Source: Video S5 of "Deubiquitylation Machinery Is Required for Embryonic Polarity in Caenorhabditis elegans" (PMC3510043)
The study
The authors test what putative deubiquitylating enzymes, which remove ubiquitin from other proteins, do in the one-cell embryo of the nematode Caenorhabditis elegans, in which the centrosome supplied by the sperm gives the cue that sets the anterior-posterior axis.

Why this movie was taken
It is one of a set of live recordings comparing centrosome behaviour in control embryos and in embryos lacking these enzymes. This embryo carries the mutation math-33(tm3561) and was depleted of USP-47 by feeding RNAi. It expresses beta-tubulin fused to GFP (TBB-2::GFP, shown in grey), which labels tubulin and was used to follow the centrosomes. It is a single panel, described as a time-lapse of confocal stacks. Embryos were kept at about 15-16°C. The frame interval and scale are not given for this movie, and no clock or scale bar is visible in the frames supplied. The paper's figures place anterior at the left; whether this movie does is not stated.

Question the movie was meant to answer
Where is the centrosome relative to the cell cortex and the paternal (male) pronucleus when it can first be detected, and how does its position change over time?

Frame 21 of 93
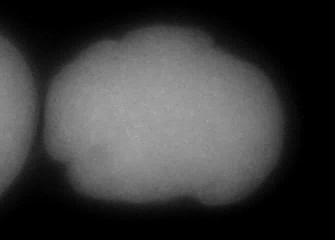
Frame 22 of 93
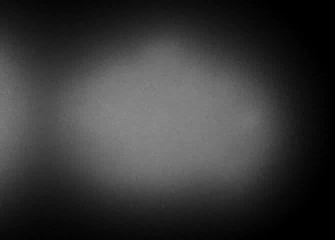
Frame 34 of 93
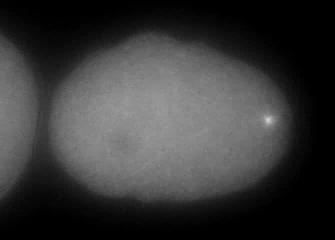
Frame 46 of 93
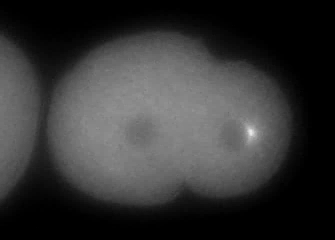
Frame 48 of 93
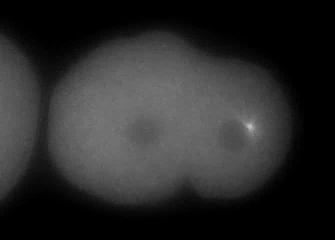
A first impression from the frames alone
A centrosome sits near the cortex apart from the male pronucleus and is captured late, with both partners moving. The frames show a TBB-2::GFP focus near the posterior cortex with no pronucleus beside it. A tubulin-poor disc appears near mid-egg by 35, about a third of an egg length away. The two approach from about 37 and join by 43, and the last part of the approach is fast. In wild type, ZYG-12, SUN-1 and dynein normally keep them together. The disc moves posteriorly while the centrosome moves anteriorly. A single posteriorward central flow could not drive both, so microtubule capture and dynein hauling is the likelier cause (inference). This rescue of a detached centrosome could show that deubiquitylases affect the first attachment more than the attachment machinery itself. One embryo cannot show that.

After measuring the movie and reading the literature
Stray centrosome and sperm nucleus meet again late
In this one worm embryo lacking two ubiquitin-removing enzymes, the sperm's centrosome lies near the posterior edge, well away from the sperm-derived nucleus, and the two later move toward each other and join, as the source paper itself reports and explains.

Limits first. The tests that would prove the mechanism (full stacks, a clock, dynein or ZYG-12 perturbation) cannot be run on this movie, and my cytoplasmic flow measurement failed its own null. Claims below are about one embryo.

In a normal worm zygote the sperm's centrosome stays beside the male pronucleus at the posterior cortex. Here a tubulin focus sits near the posterior cortex from frame 23 without a disc beside it, and a tubulin-poor disc enters view nearer mid-egg at frame 35. Separation falls from 90 px, 0.38 of egg length, at frame 35 to 20 px at frame 43 and then holds. The disc moves about 38 px posteriorly and the centrosome about 21 px anteriorly. Drift is negligible. The same kind of tracker gives 14-18 px in the attached embryo of Video S4 and 11-19 half-scale px in the wild-type Video S3, so the gap is real. Video S6 does not resolve pronuclei.

The disc was entering the focal plane as it approached, and the plane had been reselected several times; the paper's Methods say embryos were refocused until the centrosome was found. The movie therefore does not show where the male pronucleus was before frame 35. The fast last approach is one step, frame 41 to 42. No focus or splice signature was detected there, but uneven sampling cannot be excluded.

The best explanation is early detachment followed by capture on astral microtubules. Posterior flow may have helped: the anterior pronucleus also drifted posteriorly. Flow in one direction would not also bring the centrosome anteriorly. Dynein hauling is inferred; it is supported by zyg-12 mutants in PMC5838244, not by this movie.

The source paper already says this. It reports 13 of 31 embryos detached, all 13 re-associating by migrating toward one another, and cites this video. Figure 5 shows and plots the class; Figure S3B gives 0 of 12 in wild type; the Figure 7 legend gives 0 of 18 when rpn-10 is also mutated. Its Discussion likens rejoining to maternal pronuclear capture, says tracking works relatively normally, and speculates that the early attachment uses another mechanism. That is the first reader's proposed significance. What is left as new is the frame-by-frame approach, which one untimed embryo cannot carry. The finding is real, reasonably read, and already published in its source, so it scores low.

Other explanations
1) Cytoplasmic flow carried the disc posteriorly: as a contributor about 50%, alone under 10%. The anterior pronucleus also drifted, x 117 to 129 in frames 35-41 while the disc went 188 to 208. Block matching gave 2-4 px per frame posteriorward in frames 39-42, but frames 8 apart, where no match is expected, correlated as well, so flow is not measured. The focus moved the opposite way, and at 41-42 the disc moved 18 px against 5 for the anterior pronucleus. 2) Attached pronucleus hidden out of plane: about 2%; focus and disc are in the same displayed frames 37-41 at 49-73 px in-plane. 3) The disc is another nucleus: about 2%; only two discs are seen, and they meet and form one spindle. 4) The late speed-up is uneven sampling or refocusing: about 40%, cannot tell. 5) Normal variation: about 1%; 0 of 12 N2 detached.

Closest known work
PMC3510043 (opened): same movie, same event, same explanation; only the frame-by-frame track is added. PMC5838244 (opened at passages): nearest other paper. Same: aster-pronucleus forces in this zygote, no aster-pronucleus interaction in zyg-12(ct350). Different: no deubiquitylase loss, and no rejoining of a detached male centrosome in the passages read. PMC10627822 and PMC4810093: seen only in searches, not opened.

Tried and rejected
Cannot be run: 3D separation, timed speed, dynein or ZYG-12 test (no stack, clock or marker). Inconclusive: cytoplasmic flow by block matching, because the null pairs correlate as well. Weak: the search for the disc before frame 35 returned edge or scan-boundary hits; the same search finds the disc as its top hit in frames 36-41 but not in 35 or 42, so it is only a limited negative for the displayed plane. Rejected as causes: image drift, tracker offset (attached controls give small separations), tracker instability (SD 2.5 px or less). Focus break at 41-42: not detected, not excluded. The kymograph strip shows the disc only from about frame 38 because it lay lower before.

